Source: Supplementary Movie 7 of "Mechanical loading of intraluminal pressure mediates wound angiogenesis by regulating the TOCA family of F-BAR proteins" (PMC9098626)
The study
The authors injure blood vessels in living zebrafish, film the repair, and ask how blood flow and its mechanical forces affect the two cut ends, called upstream and downstream with respect to flow.

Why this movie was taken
It examines hemodynamics around one arterial intersegmental vessel (aISV) cut by laser in an anaesthetised Tg(fli1a:Myr-EGFP) larva, 3 days old. Green is membrane EGFP in endothelial cells; magenta is injected PEG-coated fluorescent microspheres (about 0.5 µm); blue is injected quantum dots (Qdot 705, about 10 nm), which visualise the lumen. Left panel: all three colours; right panel: the same field, microspheres and quantum dots only. Lateral view, anterior to the left. The upstream part of an aISV connects to the dorsal aorta; structures are not labelled in the frames. Confocal projections, about 75 frames per min; the printed clock runs from 0 to about 59 s. The matching figure (apparently the same recording) starts 2.7 h after injury, 37 min after injection; its scale bar is 10 µm.

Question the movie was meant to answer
Where do the two tracers go in and around the cut vessel, and how do they move?

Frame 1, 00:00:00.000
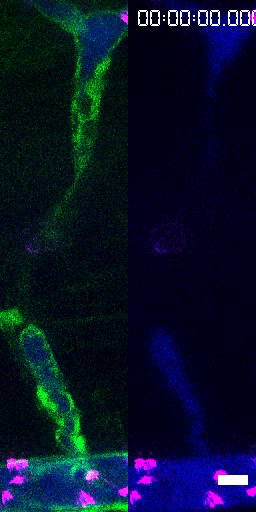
In a larval zebrafish trunk, an aISV normally carries blood dorsally from the dorsal aorta to the dorsal longitudinal anastomotic vessel (DLAV). Cutting it leaves an upstream stump exposed to aortic pressure and a downstream stump hanging from the DLAV, which neighbouring ISVs can still supply. The tracers test transport at two scales: 10 nm quantum dots can diffuse tens of micrometres into stagnant plasma within minutes, whereas 0.5 µm microspheres diffuse far more slowly and depend mainly on flow to carry them.

The two ends are still unjoined by any continuous lumen. The upstream stump, roughly 40 µm long, rises from the aorta to a rounded, apparently closed tip. Quantum dots fill it to that tip, so its lumen is open to aortic plasma, yet microspheres appear only in the aorta below. This fits a dead end with little net inflow. A narrow entrance is a weaker explanation, because in another recording of apparently this same vessel a bead does sit inside the stump. The downstream stump tapers into a thin endothelial strand; quantum dots fill its wide base at the presumed DLAV, where one microsphere is also present, but fade quickly below, suggesting a narrow or collapsed lumen. The faint ring in the gap, about 11 µm across, shows in both tracer channels. It is probably autofluorescent laser damage: another injured larva in the study has such a ring before its quantum dots arrive. One frame cannot show movement.

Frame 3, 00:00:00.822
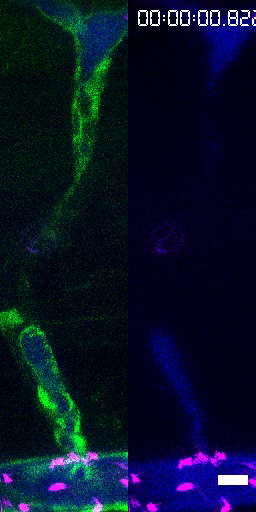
Blood in the dorsal aorta is moving fast, while the cut branch beside it stays hydrodynamically quiet. In 0.8 s the aortic microspheres have taken up a new arrangement that cannot be matched bead for bead. Aortic flow could sweep them across this roughly 40 µm field between frames, so their speed and direction can't be read here.

Several microspheres now lie along the dorsal aortic wall, right at the stump's mouth, but none appears farther up its lumen. The supply of beads therefore does reach the entrance, and probably too little flow turns into the blind branch to carry them up. In a projection, some may simply be passing the mouth. The quantum-dot column and endothelial walls are essentially unchanged.

The microsphere that lay beside the presumed DLAV at time zero has largely gone, consistent with flow there. The ring in the gap stays put, as fixed wound debris or a resident cell would, not circulating beads.

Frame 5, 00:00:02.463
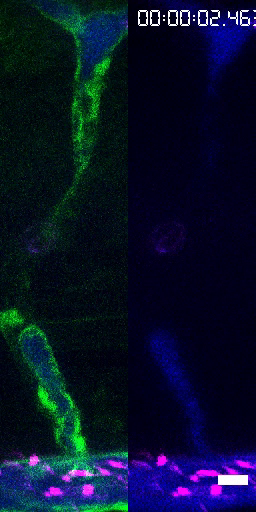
The aorta keeps renewing its microspheres while the cut branch takes in none, so the contrast between through-flow and a dead end holds over another 1.6 s. The row of beads along the dorsal aortic wall at the stump's mouth has broken up, and different beads now occupy the aorta below it. Those beads were therefore not stuck there. They were probably passing, or lingering briefly in slower near-wall flow. Many signals are stretched along the aortic axis, as expected from movement during scanning. Their width of several micrometres needs no clumping: in another recording of apparently this vessel, a bead jiggling in the stump also looks about 4–5 µm wide and diffuses about as fast as one 0.5 µm sphere should.

Quantum dots still run from the aorta to the stump's rounded tip at about the same strength, so the stump keeps its plasma-filled lumen without visible bead entry. That supports little net inflow. The downstream stump remains free of beads and its strand unchanged. The ring in the gap persists too, so it is not circulating.

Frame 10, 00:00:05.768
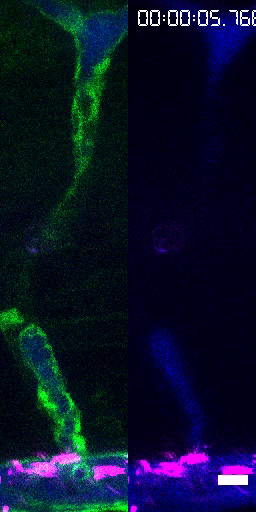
Bead supply in the dorsal aorta comes and goes within seconds, yet the blind stump still takes none in. Aortic microspheres thinned to a few, then returned as large, axially stretched patches crowded along the dorsal wall and against the stump's base. The swings probably reflect uneven bead delivery and a heartbeat (typically 2–3 per second at this age) undersampled at one frame per 0.8 s; the patches may be clumps, or several beads smeared by movement.

Even with this crowd at its entrance, the stump shows only its steady quantum-dot column. Membrane EGFP now outlines a ring several micrometres across in the aortic wall just below the stump, probably its opening seen obliquely; an uninjured aISV in the same study has a similar endothelial loop at its root. If so, the opening is much wider than one bead, which weakens the narrow-neck explanation and favours lack of inflow, although large clumps could still be excluded.

A faint bead-channel speck flickers dorsally at about 4.9 s, but it lies some 5 µm outside the presumed DLAV, where no quantum dots mark a lumen, so it says nothing about flow there. None entered the downstream stump.

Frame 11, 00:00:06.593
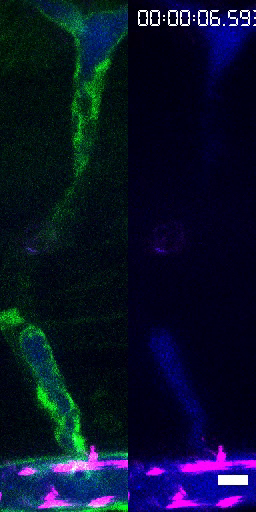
The aorta has again exchanged its microspheres within one frame interval, while the stump still shows no compact bead signal in its lumen. Beads now lie along both the dorsal and ventral sides of the aorta, so the supply is not confined to the wall beneath the branch.

At the stump's root, a short bead signal projects about 3–4 µm dorsally past the aortic wall. It sits just posterior to the stump's endothelium, so it does not clearly mark entry; a moving bead smeared by scanning is more likely, since the wall itself holds still. A tiny, fainter spot lies at the posterior edge of the quantum-dot column, roughly 6 µm above the wall. It may be a bead dipping into the mouth, but it is far smaller and dimmer than the beads below, and similar faint signals flickered near the root one frame earlier.

Quantum dots still fill the stump to its tip, as expected for open but nearly stagnant plasma. The endothelial ring I read as the opening is no longer distinct under the beads, so its width remains uncertain. The downstream stump stays bead-free.

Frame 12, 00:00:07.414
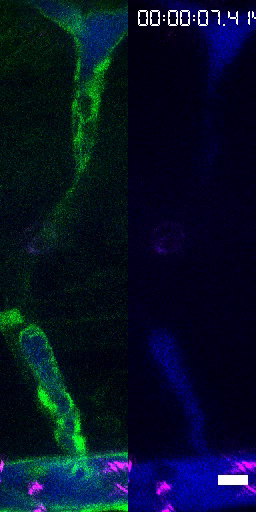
The dorsal aorta has cleared the crowd of microspheres from the stump's entrance within one frame interval, and none was left inside the branch. The short dorsal projection at the root and the faint spot touching the lowest quantum-dot column are both gone, with no bead farther up the lumen. This supports a smeared passing bead over lasting entry, though a brief dip in and out of the mouth can't be excluded. The few aortic beads now lie away from the entrance, one group broken into slanted streaks, as expected for movement during scanning.

With the beads gone, the quantum-dot column runs down to the aorta, and membrane EGFP again outlines the small ring just below the stump. Its return in the same place strengthens the reading of a stable opening hidden by bead signal, but doesn't prove it is open to beads. The stump's plasma still probably connects with the aorta without appreciable through-flow. The downstream stump is unchanged and bead-free.

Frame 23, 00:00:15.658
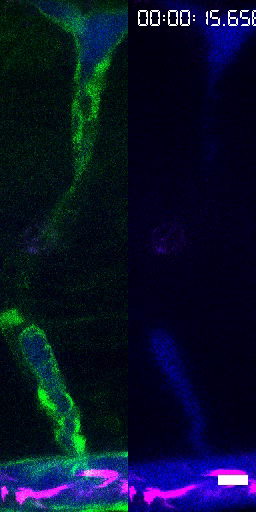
Aortic flow keeps delivering microspheres to the mouth of the cut branch, yet over these 8 s none is seen travelling up it. A bead signal sits at or within a few micrometres of the mouth from about 10.7 to 14 s while the other beads rearrange. Either successive beads pass there, or some linger in slow or recirculating fluid, as is known where flow crosses a blind cavity. Their identity can't be tracked at this frame rate.

The aortic signals shift from mostly compact spots to long streaks, including a hooked one beside the mouth now. Probably this reflects different phases of the heartbeat caught during scanning, so the hook can't be read as a true path or eddy.

Repeated bead arrival without entry makes scarce supply an unlikely explanation and favours little net inflow. Size exclusion at the neck is also unlikely, since in another recording of apparently this vessel a bead has got well inside the stump. The stump's quantum-dot column stays steady to its tip, and the downstream stump remains bead-free.

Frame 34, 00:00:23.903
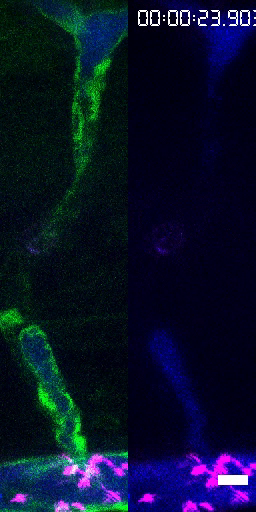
The dead-end branch stays free of microspheres while the aorta passes several more groups of beads across its mouth. Aortic beads shift from long streaks to mostly compact spots, with both forms present midway, as expected when pulsatile flow is caught at slower and faster moments. By 23.9 s a crowd again overlaps the stump's mouth, but no bead lies farther up the lumen.

At 19.8 s a bead signal briefly crosses the dorsal aortic wall just posterior to the stump's root, where a similar projection appeared at 6.6 s. It sits outside the quantum-dot column and is gone within one frame, so smearing of a passing bead still fits better than entry. Its return at the same spot may mean that beads tend to pass close under the wall there.

A 0.5 µm bead in still plasma would probably diffuse only about 5 µm in 24 s, so no bead arriving now should reach the distal lumen without inflow. In the 37 min since injection, however, free beads could have diffused roughly 40–50 µm, so slow diffusion alone does not explain an empty stump. The ring below the stump reappears whenever beads clear it, so it is a stable endothelial feature. Quantum-dot filling and the bead-free downstream stump are essentially unchanged.

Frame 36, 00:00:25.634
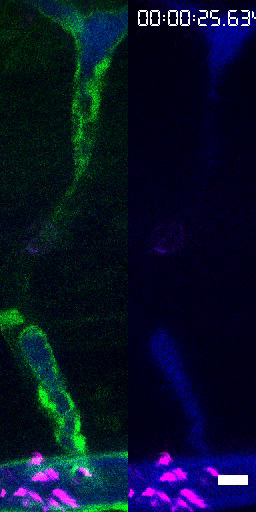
The aorta sweeps the latest crowd of microspheres off the stump's mouth within about 1.7 s, again without any entering the branch. At 24.8 s a bright bead group lies against the dorsal aortic wall, touching the base of the quantum-dot column. By 25.6 s that spot is clear, and the nearest bead on the dorsal wall lies about 10 µm anterior. Blood in the dorsal aorta normally runs toward the tail, so this is more likely a new bead arriving from upstream than the same one moving against the flow.

Another bead signal now overlaps the endothelial ring below the stump. It could be at the opening or simply passing at another depth, and nothing lies above it in the lumen. Close approach followed by clearance fits flow passing across a stagnant side branch. Quantum-dot filling to the stump's tip and the bead-free downstream stump haven't changed.

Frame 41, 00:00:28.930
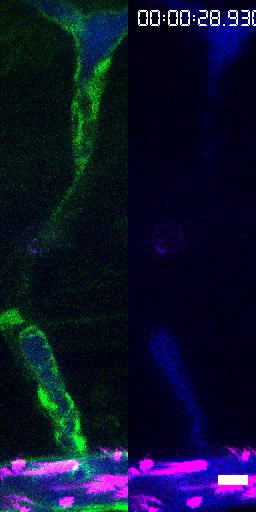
The dorsal aorta keeps sending microspheres past the cut branch, and still none travels up it. Beads sit on both sides of the endothelial ring at 27.3 s and against its posterior side at 28.1 s. By 28.9 s they are replaced by a streak well over 20 µm long that ends beside the mouth. The change from compact spots to long axial streaks again fits pulsatile flow caught during scanning, though several beads could share one streak.

Bead signal now also spills past the dorsal aortic wall about 12 µm posterior to the root, where no branch is visible. This supports smearing of near-wall beads as the cause of the earlier projections too.

Near the presumed DLAV, a bead appears briefly at 28.1 s and is gone by 28.9 s. Beads therefore probably reach the dorsal circulation, but none enters the downstream stump. Its faint quantum-dot trace and the membrane outlines of both stumps hold steady, so neither lumen is remodelling over these seconds.

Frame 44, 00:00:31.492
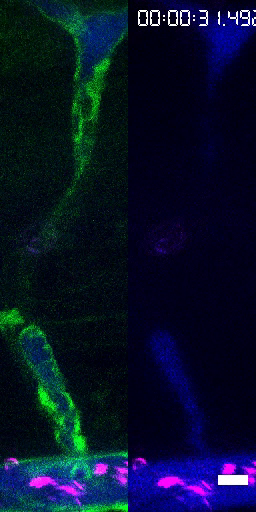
The aorta flushes another set of microspheres past the branch mouth in about 2.6 s, and the stump's plasma column still holds none. Beads first lie across the mouth as axial streaks. At 30.6 s a short, slanted bead signal overlaps the endothelial ring, the closest approach in this interval. By 31.5 s it has gone without any bead appearing above it, so it probably passed by or dipped in only briefly.

With the mouth clear, membrane EGFP there looks more like an arch open toward the aortic lumen than a closed ring. That fits the rim of an opening, though a fold of endothelium could look similar. A hooked bead signal now lies on the dorsal wall well anterior to the branch, so such shapes are not specific to flow at the mouth.

Quantum dots still reach the stump's tip, and the downstream stump remains bead-free, with no clear remodelling of either end.

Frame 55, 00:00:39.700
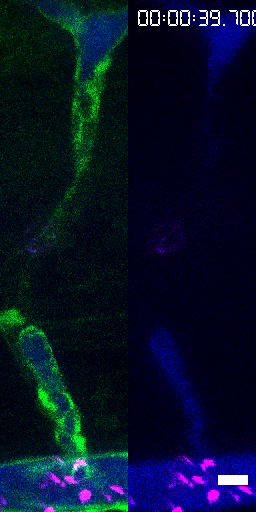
The aorta still carries microspheres past the blind branch without visibly loading it, although some come to its very threshold. At 33.1 s, amid long axial streaks, a thin curved bead signal runs from the aorta to the anterior edge of the lowest quantum-dot column, ending only about 2–3 µm above the aortic wall, and it is gone one frame later. Because it is continuous with aortic signal, it could be a bead dipping into the mouth, as a weak eddy or pulse-driven sloshing could produce. Several beads caught during scanning could draw the same curve, and another faint signal crosses the wall just anterior to the root at 34.8 s.

From 34.8 s the aortic beads are mostly compact or short, slanted signals, probably caught in slower phases of the heartbeat. They crowd around the endothelial arch by 38.1 s, and one group overlaps it now, yet none lies farther up the lumen. Any exchange therefore seems confined to the first few micrometres, with the plasma above nearly stagnant. The quantum-dot column and the bead-free downstream stump are unchanged.

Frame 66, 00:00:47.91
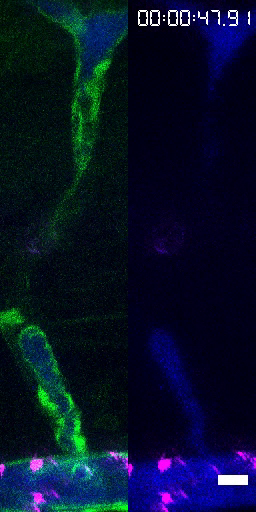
The aorta runs through a slow-looking, fast-looking and slow-looking phase again, and the cut branch takes no beads in any of them. Compact microspheres give way at 43.8 s to one streak about 35 µm long, following the vessel's axis straight past the mouth, then to shorter streaks and compact groups. This probably samples different heartbeat phases, although several beads could share the long streak.

At 42.2 and 46.3 s, faint specks reach the base of the quantum-dot column, but similar specks lie beyond the aortic wall where no branch is visible. They don't establish entry, and by 47.9 s the mouth is nearly clear.

The stump's small volume might hold only about one bead at aortic density, so its emptiness excludes steady bead-carrying inflow better than it proves a barrier. In an uninjured aISV filmed for the same study, beads show up in the branch in about half the frames even though far fewer are in its aorta, so the empty branch here points to lost through-flow. The steady quantum-dot column and bead-free downstream stump show no remodelling.

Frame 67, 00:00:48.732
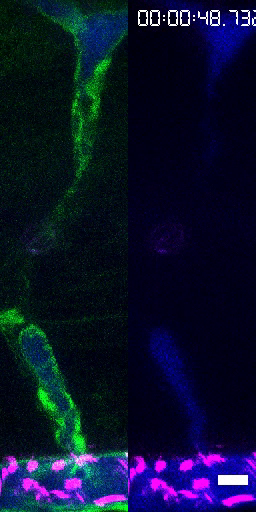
The dorsal aorta refills with microspheres within 0.8 s, and a bright group now lies across the mouth of the cut branch, yet none is seen farther up the lumen. The group covers the top of the endothelial arch, and a short slanted tip rises to the base of the quantum-dot column. A faint speck may lie just inside the stump's root, but a similar one sits outside the vessel just posterior to it, so this doesn't establish entry.

Along the dorsal side of the aorta, compact bead signals lie roughly 8–9 µm apart, while a streak about 10 µm long runs near the ventral wall. Because each frame is a projection, one moving bead could appear at several positions, and slow and fast heartbeat phases could mix. Bead counts, and my estimate of about one bead per stump volume, are therefore less certain than I implied.

Quantum dots still reach the closed tip, and the downstream stump remains bead-free.

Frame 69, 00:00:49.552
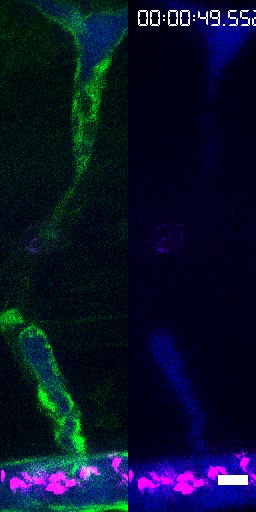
The aorta sweeps the bead group off the branch mouth within 0.8 s, and the stump again keeps none. The slanted tip at the base of the quantum-dot column and both faint specks beside the root have vanished, with no bead above them. That favours passing or smeared beads, although a bead dipping in and out remains possible. Aortic microspheres now form compact clusters mostly along the middle of the vessel, the nearest group lying several micrometres below the mouth beside the endothelial arch. Compact signals suggest a slower heartbeat phase, but clumping or repeated capture of one bead could also produce clusters.

The dorsal aortic wall and the stump's tip both hold their positions to within a fraction of a micrometre while the beads are exchanged. Bead signals that seem to cross the wall near the root are therefore better explained by smeared or blurred near-wall beads than by movement of the wall. Quantum dots still connect the aorta to the closed tip, and the downstream stump remains bead-free.

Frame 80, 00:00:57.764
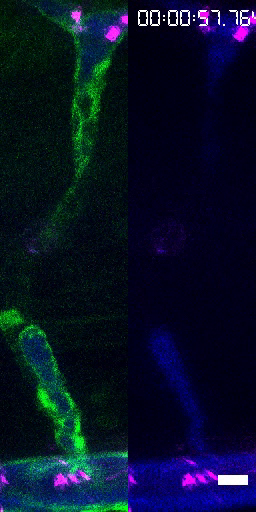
Blood-borne microspheres now reach the open base of the downstream stump, where fluid moves far more slowly than in the aorta. From 52.8 s, beads appear at the presumed DLAV. Two lie in the base at 53.7 s; by 54.5 s the base is empty and a similarly spaced pair sits on the DLAV's anterior arm, perhaps the same beads carried about 10 µm. From 55.3 s a small group persists in the base as compact signals, with one staying near the anterior wall for about 2.5 s. Another signal sits about 3 µm farther down the wide base by 57.8 s, probably the same bead drifting in at a few µm/s or less. Neighbouring vessels probably supply this fluid, and a weak eddy or brief adhesion could hold beads there. None enters the narrow strand below, as expected for a dead end or nearly collapsed lumen.

The aorta meanwhile passes compact beads, nearly clears at the mouth, then shows long streaks at 56.1 s before short slanted signals return, yet its blind branch still admits none. Thus beads reach the openings of both stumps, while their distal parts remain bead-free; the upstream one still holds quantum dots to its tip.

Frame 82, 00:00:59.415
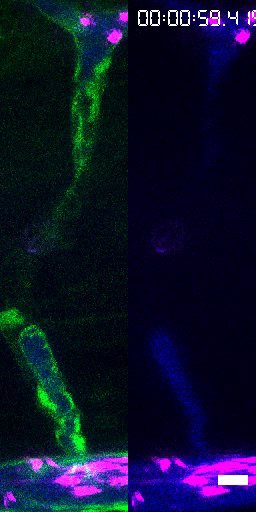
The two cut ends finish in the same contrast: fast, uneven aortic flow passes the upstream stump, while beads linger at the downstream stump's wide base. Within 0.8 s the aortic mouth goes from cleared of microspheres to crowded by a dense group, with long streaks posteriorly and compact or slanted signals anteriorly. Even this surge puts none in the stump, whose quantum-dot column still reaches its closed tip. One frame is too brief to exclude later entry.

Near the presumed DLAV, three bead signals persist. The anterior one shifts about 3–4 µm into the base over 1.7 s, while the other two move about 1 µm. My earlier drift estimate needn't mean flow: Brownian motion alone could move a single bead about 2 µm in that time. Weak adhesion or slow fluid remain possible. The signals' width of several micrometres does not itself point to clumps, because a bead diffusing like a single sphere looks just as wide in another recording of apparently this vessel.

Overall, quantum dots mark plasma-filled lumen, whereas visible beads stay at or near the openings, favouring little net flow in both stumps.

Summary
The severed artery behaves as two blind side branches of a working circulation. The upstream stump opens to the dorsal aorta, so it probably shares aortic pressure but has no outlet. Quantum dots fill it to its rounded tip at constant strength throughout the minute, with no visible leak into the gap. The downstream stump holds quantum dots mainly in its wide base at the presumed DLAV and tapers into a strand with little visible lumen.

Aortic microspheres rearrange in every new 0.8 s image and shift between compact spots and streaks, probably reflecting pulsatile flow caught during scanning. They crowd the upstream mouth at 5.8–6.6, 23.9, 48.7 and 59.4 s, yet none is seen travelling up. The nearest approach is a tiny, faint spot about 6 µm above the aortic wall at 6.6 s, which is not certainly a bead; a curved signal at 33.1 s reaches only 2–3 µm past the wall. From 53.7 s, beads visit the downstream base, leave by 54.5 s, then gather there from 55.3 s and move only micrometres over seconds, without entering the strand. Neither end visibly remodels, as expected for so short a recording.

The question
The movie answers this partly. Where the tracers go is clear: microspheres travel in the aorta and reach both openings, while quantum dots also occupy the whole upstream stump and, faintly, part of the downstream one (0, 25.6, 47.9 and 59.4 s). Movement is less clear. Aortic beads turn over within a frame (6.6 to 7.4 s; 48.7 to 49.6 s), but their direction and speed can't be tracked. Beads at the downstream base are slow (55.3–59.4 s).

This favours little net flow in both stumps. The study's other recordings help: in an uninjured aISV beads appear in the branch in about half the frames, whereas apparently this same cut vessel, filmed another time, holds one bead that only jiggles, about as fast as Brownian motion predicts. Size exclusion is therefore unlikely, though low bead numbers still limit the test. Quantum dots had filled before filming, so their route is unseen here; in another larva, restarted after cardiac arrest, they climb such a stump over minutes (about 0.3 µm/s by the authors' estimate), which suits diffusion.

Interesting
First, a ring about 11 µm across stays in the gap near the end of the downstream strand, in both tracer channels. It is probably autofluorescent laser damage and not captured tracer, because another injured larva shows such a ring before quantum dots reach its vessels. I am fairly confident, though a phagocyte is not excluded. Imaging this same wound before injection, with a macrophage reporter, would settle it.

Second, membrane EGFP forms a stable ring or arch beneath the upstream stump whenever beads clear. It is probably the rim of the branch opening, with moderate confidence, since an uninjured aISV has a similar loop at its root; an endothelial fold is possible. Its width and any vortex there could limit bead exchange. High-resolution 3D imaging, graded bead sizes and much faster filming would test this.

Third, a bright endothelial structure sits against the upstream tip, and faint membrane signal appears to extend from it toward the downstream strand. It could be an early bridge without a lumen, or a separate cell overlapping in projection. My confidence is low. Mosaic labelling followed until the ends join would show whether it takes part in repair.

